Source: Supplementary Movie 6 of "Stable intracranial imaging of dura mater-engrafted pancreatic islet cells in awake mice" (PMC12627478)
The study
The authors transplant isolated mouse pancreatic islets onto the dura mater (outermost brain membrane) of recipient mice, under a glass cranial window, and image the grafts by confocal microscopy in living mice, awake or anesthetized.

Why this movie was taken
It is one of three example recordings of β-cell calcium activity, in awake mice, under Hypnorm and under isoflurane; this one is Hypnorm (fentanyl-fluanisone plus midazolam, injected i.p.). Donor islets express the calcium sensor GCaMP3 only in insulin-producing β-cells (Ins1Cre:GCaMP3); recipients are female C57BL/6J mice. Single panel, greyscale: GCaMP3 fluorescence, brighter when cytosolic calcium rises. One confocal plane, 1 frame per second, played at 10 frames per second (10x real time). The file opens with a text card; the clock is hh:mm:ss and reads 00:10:40 at the end. Scale bar 50 µm. Anesthetized calcium imaging was done 6-16 weeks after transplantation; the exact week and any glucose injection are not stated for this movie.

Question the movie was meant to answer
How does calcium in the β-cells of the grafted islet behave over time under Hypnorm, in individual cells and across the islet?

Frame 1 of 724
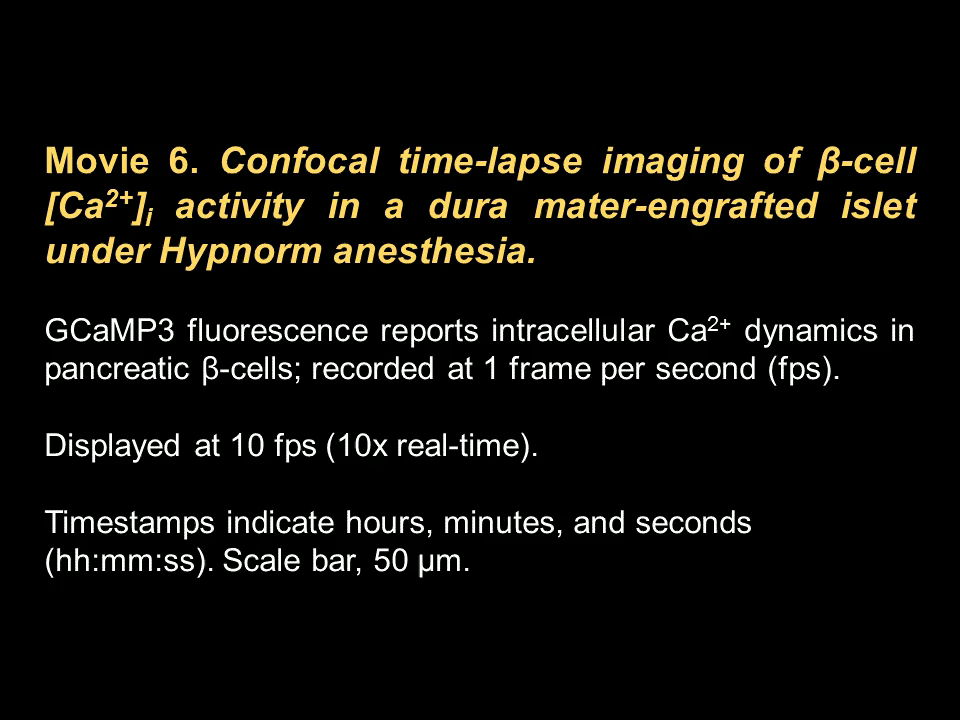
The system is a mouse pancreatic islet living on the dura mater of another mouse, where it depends on host blood vessels for glucose and oxygen. Its β-cells, the only cells carrying GCaMP3, convert blood glucose into insulin release. From work on isolated and pancreatic islets, we know that glucose metabolism raises ATP/ADP, which closes K-ATP channels and depolarizes the membrane. Voltage-gated calcium channels then open, and the calcium that enters triggers insulin granule exocytosis. Connexin-36 gap junctions couple neighbouring β-cells electrically, so above threshold glucose their calcium usually oscillates together or travels as waves, while below it the cells stay quiet or fire individually.

The experiment asks which of these behaviours persists under Hypnorm. The drugs could act indirectly, through blood glucose, autonomic tone or blood flow, or directly: α2-adrenergic input, for example, is known to hyperpolarize β-cells and suppress insulin release. Sampling once per second should resolve slow oscillations and most wave spread, but not single action potentials.

This frame is only the title card, confirming the sensor, the anesthetic and the frame rate. No β-cell is visible yet, so the islet's starting calcium level and its degree of synchrony are still unknown.

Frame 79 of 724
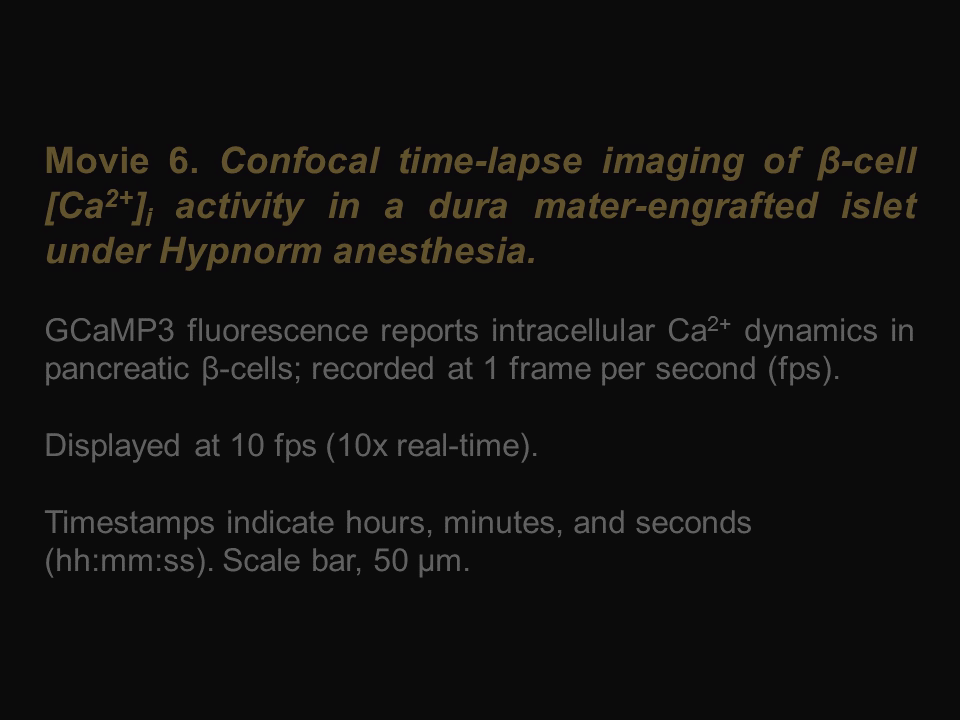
The islet's β-cells are still out of sight: the title card is only fading out, and its dimming says nothing about calcium. No recorded islet time seems to have passed either, because a recording of 10 min 40 s at one frame per second fills about 640 of the 724 frames, leaving roughly the first 80 for the card.

When the β-cells appear, their first brightness will need careful reading. GCaMP3 is known to be dim at resting calcium, so quiet β-cells may be hard to see, while a steadily bright cell could hold high calcium, express more sensor or simply lie better in focus. Only rises and falls within the same cell will report its activity, and only their timing across neighbours will show whether gap-junction coupling is coordinating the graft under Hypnorm.

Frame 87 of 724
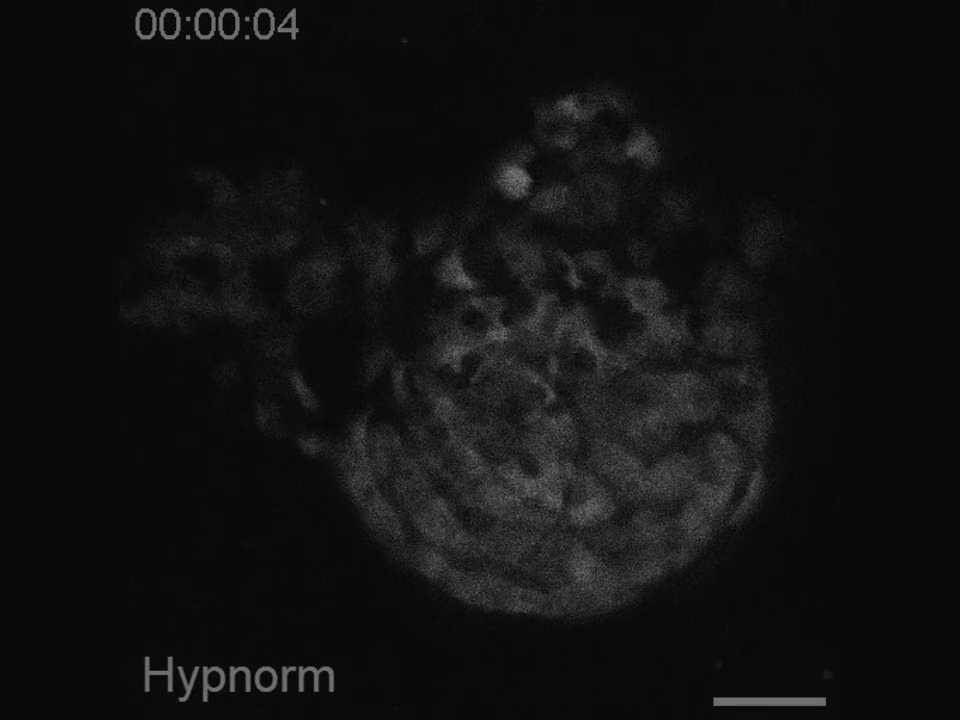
The graft's β-cells are now visible at 4 s, packed into a rounded body roughly 190 µm across, with a smaller cell cluster at one edge and a looser, fainter extension beside it. β-cells carrying the sensor have therefore survived in number on the dura. The dark curved bands and round gaps between them are probably host-derived capillaries, the route by which blood glucose reaches the cells, though unlabelled α- or δ-cells would look just as dark.

Most cells share a similar, modest GCaMP3 signal, with no region clearly in a calcium peak. One round cell in the small cluster, about 15 µm wide, is much brighter. It may hold high calcium, or express more sensor, or be a stressed cell with GCaMP in its nucleus; later frames could separate these. The picture is still fading in, so overall dimness does not show that the islet is resting, and a single time point cannot reveal synchrony.

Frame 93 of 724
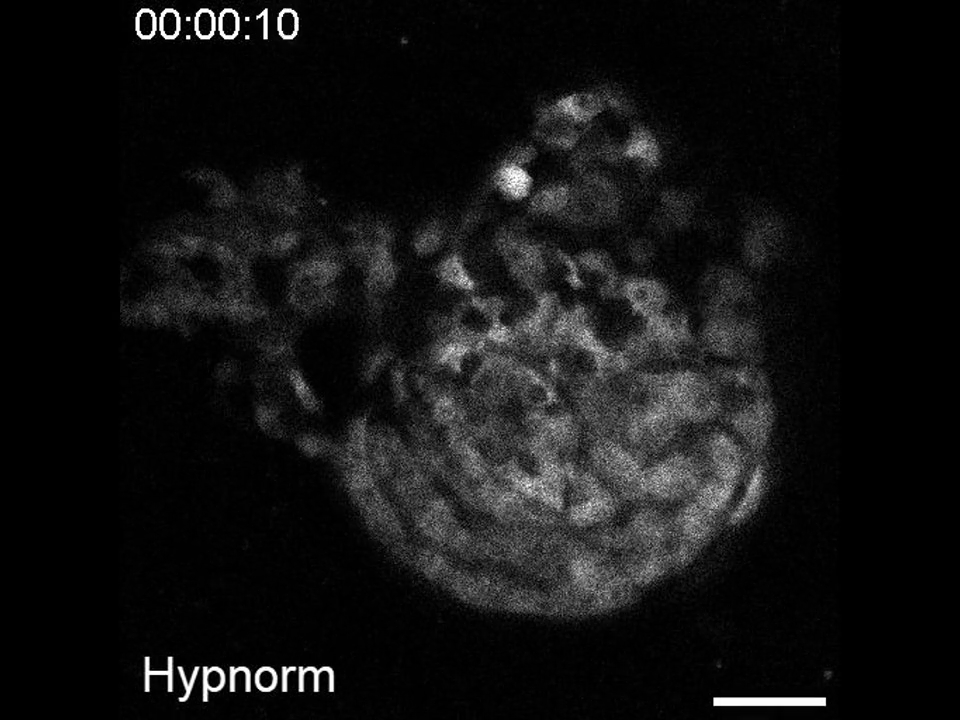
The β-cells give no clear sign of a shared calcium rise between 4 and 10 s. The whole graft brightens, but the caption and scale bar brighten with it as the picture finishes fading in, so this is not evidence of calcium entry. Once that fade is allowed for, the main body is level or slightly falling, and none of its regions shows a convincing rise.

At full brightness, several β-cells show a bright cytoplasm around a darker nucleus, as expected when GCaMP3 is kept out of the nucleus. The very bright round cell in the small cluster looks filled throughout, and relative to the fade its signal is steady. The filled look would suit sensor in its nucleus or a cell cut away from its nucleus, but six seconds are too few to tell lasting high calcium from a rise that lasts tens of seconds. From here, changes within each cell can be read against a usable baseline.

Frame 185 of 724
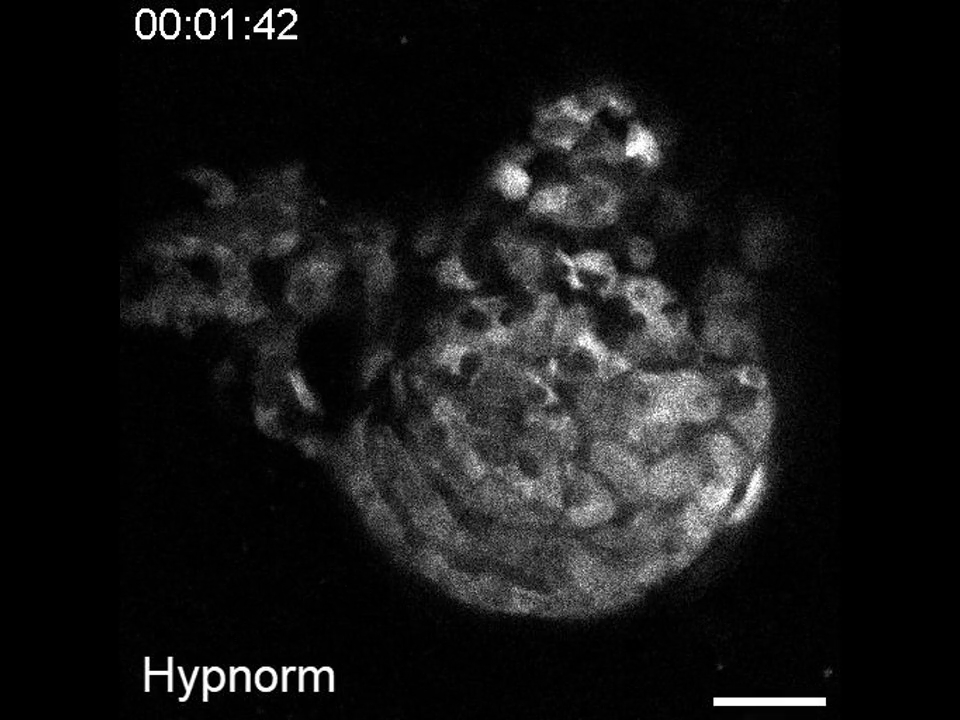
The β-cells now show slow, partly coordinated calcium activity under Hypnorm. GCaMP3 fluorescence in the main body falls after 10 s, probably the tail of an active phase that the fade-in hid. It stays low from roughly 40 to 70 s, then rises strongly by 1:42, most clearly in the flank and the cells around the dark gaps. Cell outlines hold, so a focus shift or change in illumination is unlikely to explain it.

The looser extension does something faster: its cells flash together about every 13 s, each pulse lasting a few seconds. In mouse islet slices, fast oscillations of about five per minute, attributed to bursts of electrical activity, ride on slow ones (PMC8021717), so these cells are probably bursting in step through gap junctions.

Timing differs elsewhere too. A cell beside the small cluster is high from about 0:30 to 1:10, while the body is low. The thin flank-edge cell, an outer cluster cell and the bright round cell flicker first, then stay raised by about 1:20 to 1:30, ahead of most of the body. They may be more excitable, or follow local rhythms.

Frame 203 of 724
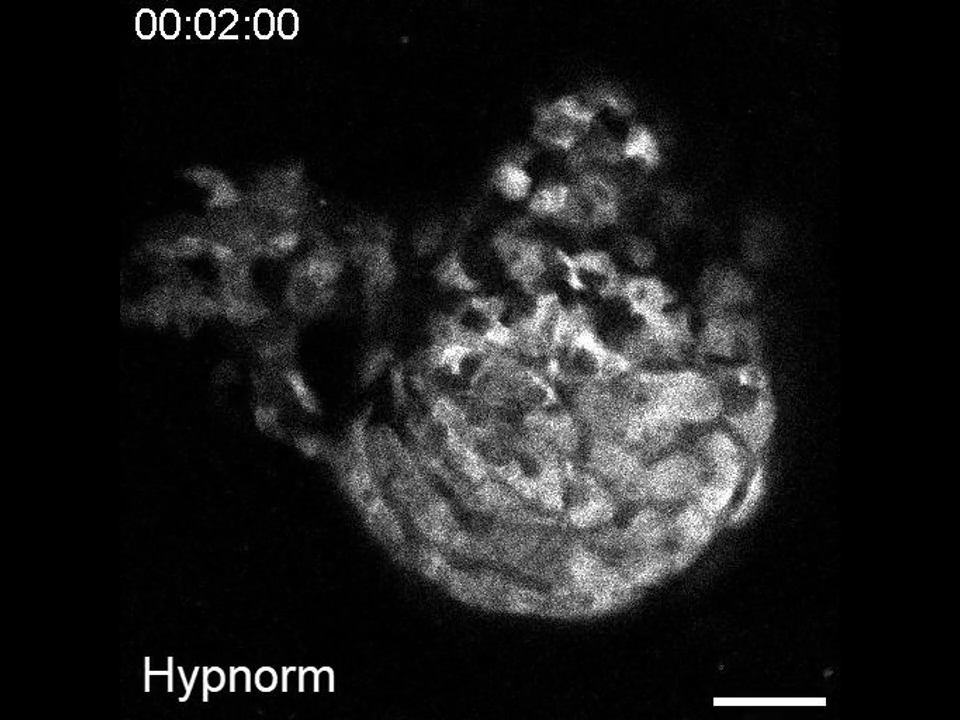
The main body's β-cells are moving further into a shared high-calcium phase. The flank was already bright at 1:42 and gains comparatively little. Cells around the dark gaps strengthen within the next 10 to 14 s, while those in the centre and lower rim climb gradually until 2:00. The rise therefore spreads unevenly over about 18 s, with no sharp front. In mouse islet slices, calcium waves travel at roughly 70-90 µm/s (PMC3855743) and would cross this body in two to three seconds. This looks more like graded recruitment, perhaps as cells reach threshold at different times or as calcium builds up slowly during bursting.

The small cluster adds little because it was already high: it rose ahead of the body, and its outer cell has even eased. The thin flank-edge cell, another early riser, simply stays high.

The extension now joins. After its last separate pulse at 1:42 it climbs from about 1:50 and no longer returns to baseline, so its fast bursts appear to merge into a slow active phase some 15 s behind the body.

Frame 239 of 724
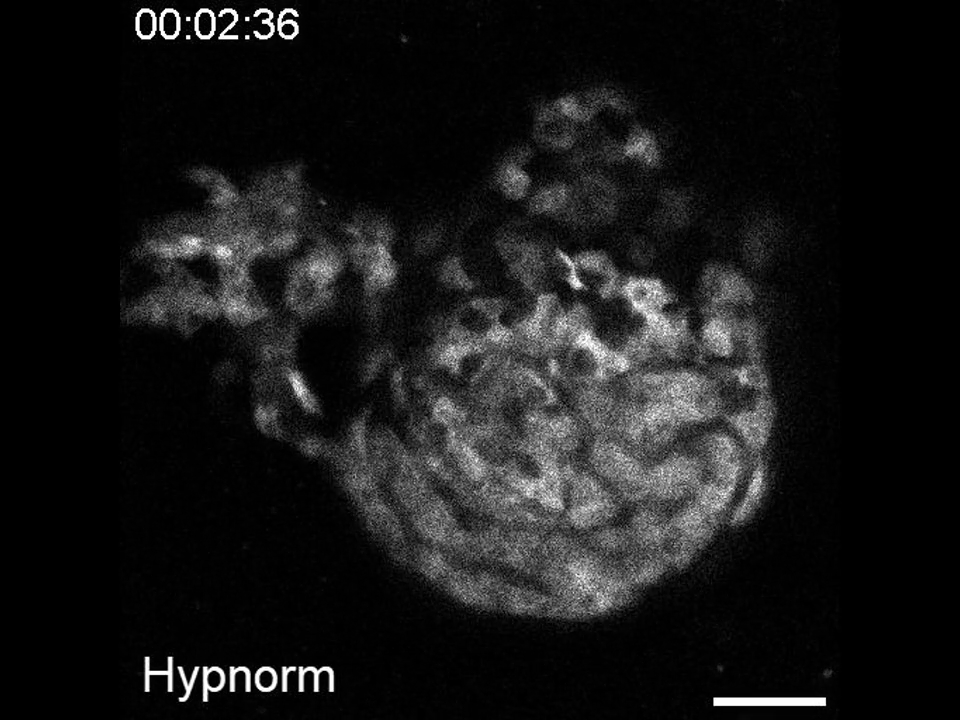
The main body's β-cells are leaving their high-calcium phase. Their GCaMP3 signal holds near its peak until about 2:12 to 2:18, then falls gradually through 2:36. Cells in the central and lower regions dim broadly, while some around the dark gaps and along the flank stay brighter, so the phase ends as unevenly as it began. The previous fall was already under way at 10 s, so the cycle lasts roughly two and a half minutes, within the range of metabolically driven slow oscillations in mouse islets. Probably K-ATP channels reopen as ATP/ADP drops, the membrane repolarizes, and pumps clear the calcium.

The small cluster, which rose first, also leaves first, including the bright round cell; one of its cells peaks near 2:06 and drops within about 12 s. The loose extension instead keeps climbing through the whole interval and is near its maximum at 2:30 to 2:36, as do cells at the body's upper flank. Opposite changes in one plane argue against bleaching or a general loss of illumination, and show activity ordered from cluster to body to extension.

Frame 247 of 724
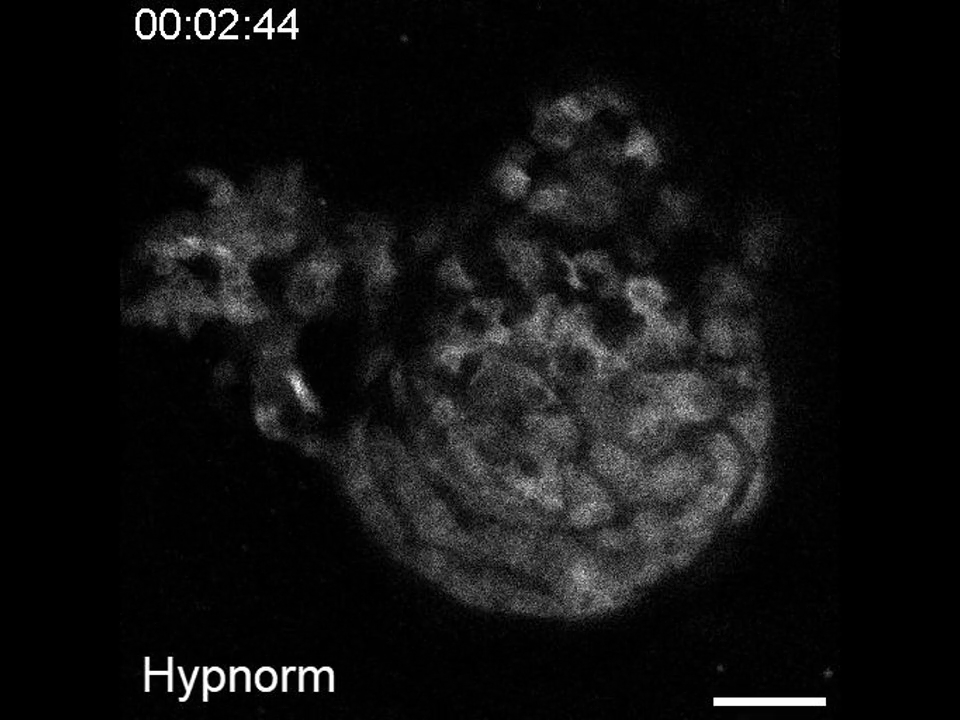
The main body's β-cells are now completing their exit from the high-calcium phase, and the cells that held out longest are joining. The central cells dim first, by about 2:38 to 2:40. Those around the dark gaps and at the upper flank, still bright at 2:36, lose most of their excess signal by 2:44. GCaMP3 is known to release calcium within about a second, so a fall lasting several seconds probably tracks calcium itself, as channels close and pumps in the plasma membrane and ER clear it.

One ring-shaped cell beside a large gap stays bright around its dark nucleus, so neighbours still repolarize at different times. The extension, which brightened late, now dims too. That suggests a lag behind the body rather than full independence, though one cycle cannot prove coupling. The small cluster, already low, and a slender cell beside the extension's large gap change little, which argues against a general loss of illumination.

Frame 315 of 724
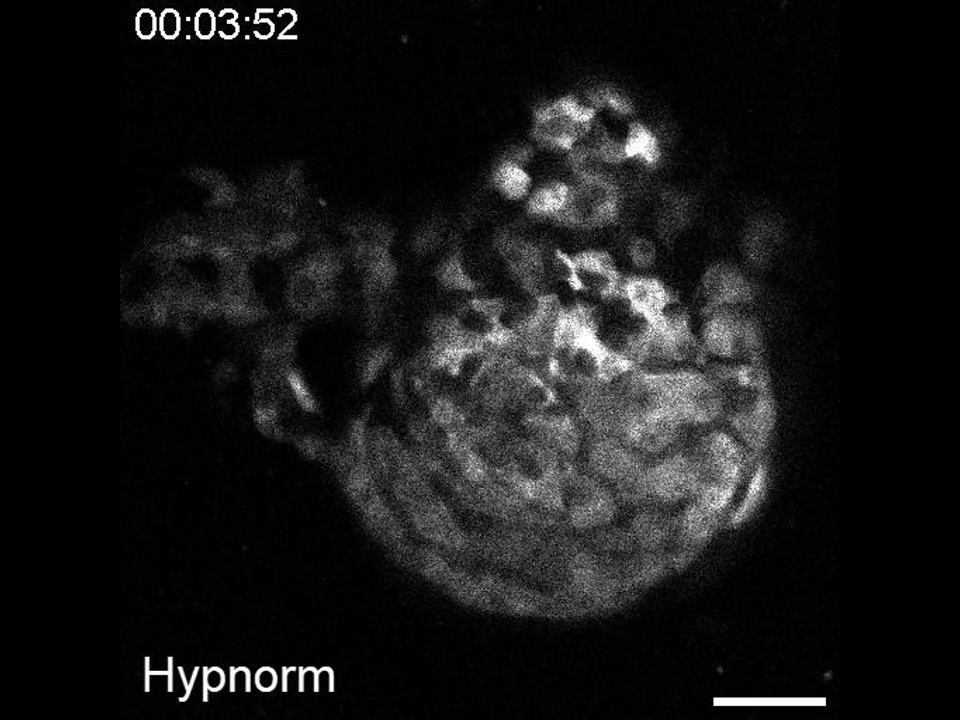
The main body's β-cells rest in low calcium until about 3:36, then enter a second high-calcium phase that strengthens by 3:52, roughly two minutes after the first. A slow, repeating oscillation therefore continues under Hypnorm, probably driven by a metabolic cycle that closes K-ATP channels again. Two brief pulses, at 3:14 and 3:26 to 3:28, come first: the thin flank-edge cell, the flank, the cells around the dark gaps and much of the body brighten for a few seconds and fall back, as if short bursts fail before one is sustained.

The order of recruitment partly repeats. The cell beside the small cluster rises from about 3:06 and dims again by 3:42. A cluster cell is bright by 3:18, and others follow by 3:42. Cells around the gaps and on the upper flank then surge, with the lower rim lagging. Early cells may be more excitable or better supplied with glucose, but their lead does not show that they trigger the rest.

The extension leaves its slow phase by about 2:56, then pulses weakly every 12 s or so without joining the new one.

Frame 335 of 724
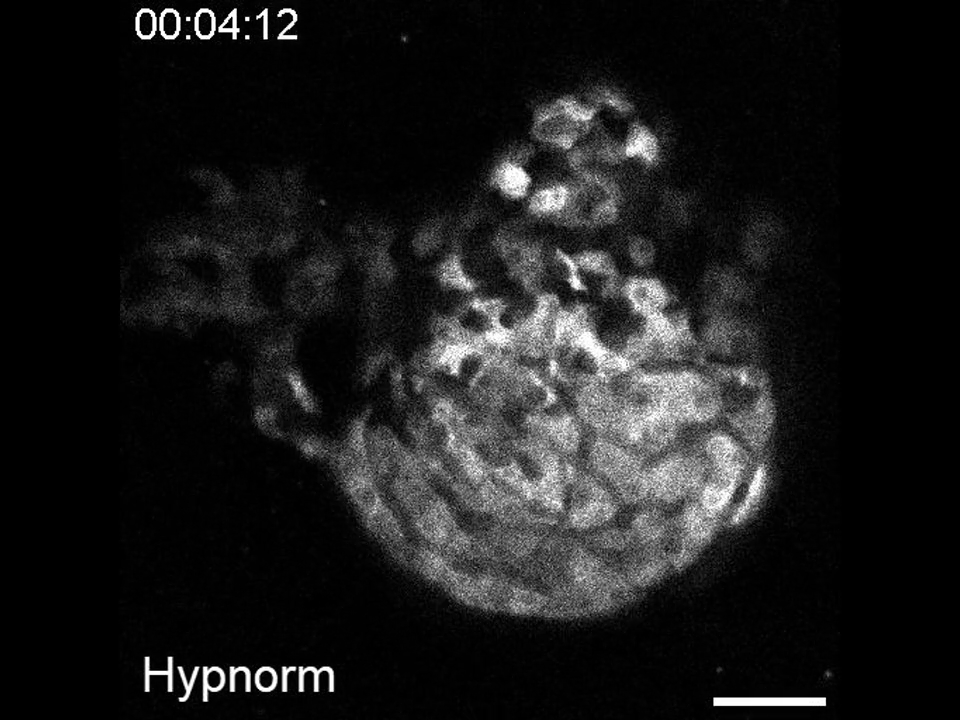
The main body's β-cells are completing their second high-calcium recruitment, and again as a gradual build-up rather than a sharp wave. Cells around the dark gaps nearest the small cluster were already high at 3:52 and then level off or ease slightly. Those around the gaps toward the extension, the centre and the flank strengthen through about 4:02, and the lower rim keeps climbing to 4:12. The early-to-late order thus resembles the first cycle, suggesting stable regional differences in excitability, coupling or glucose supply, rather than random firing.

Cells on the body's upper flank do the opposite: having surged with the earliest gap cells and peaked near 3:46, they fall back while the rest still climb, so their active phase is brief this time. The extension makes only small pulses about every 12 s and no slow rise, so it is skipping this cycle while its fast bursting continues.

In the small cluster, the bright round cell rises by about 4:02 while a neighbour fades, so even adjacent β-cells are not strictly synchronous.

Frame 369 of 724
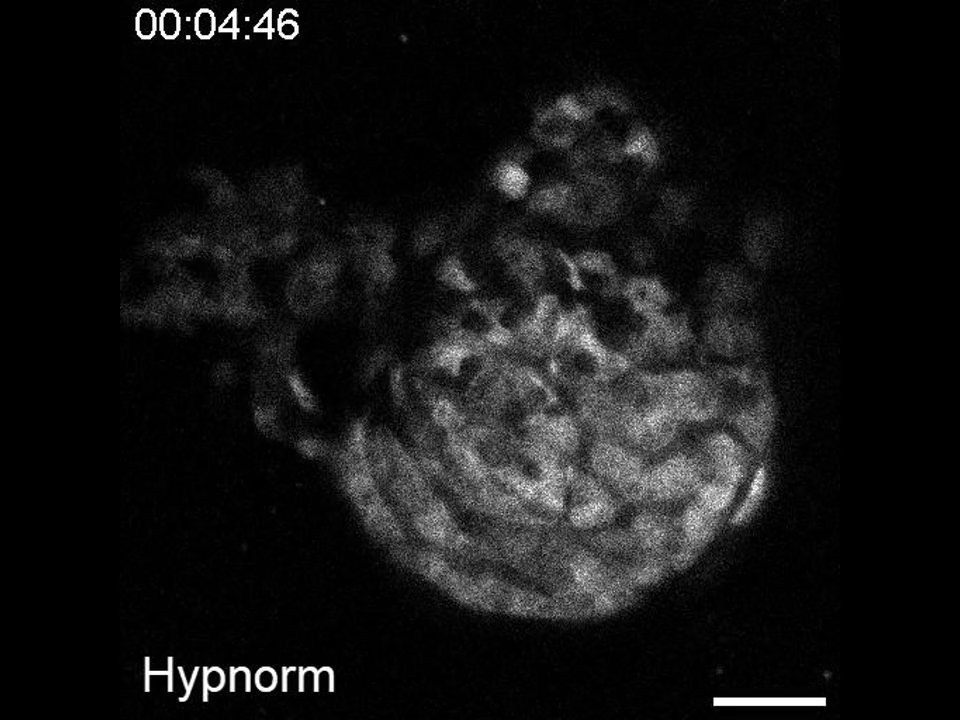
The main body's β-cells hold their second high-calcium phase until about 4:34, with the flank and lower rim lasting to a final small pulse at 4:42, and GCaMP3 then falls clearly by 4:46. Recruitment and exit both come slightly over two minutes after their first-cycle counterparts, so the oscillation is persisting with a similar period under Hypnorm. Probably ATP/ADP is dropping again and K-ATP channels are reopening.

The small cluster leads the exit: the cell beside the bright round one fades from about 4:22 to 4:40, while the round cell holds out and dims only by 4:46. Ring-shaped cells around the dark gaps, among the last to leave in the first cycle, now lose signal from about 4:20, before the lower body. The order of recruitment thus seems more repeatable than the order of exit, perhaps because cells that start early also finish early this time.

The extension does not take over as the body declines. It makes further brief pulses about every 13 s, near 4:28 and 4:42, and returns to baseline between them, so its slow phase has been missed altogether this cycle.

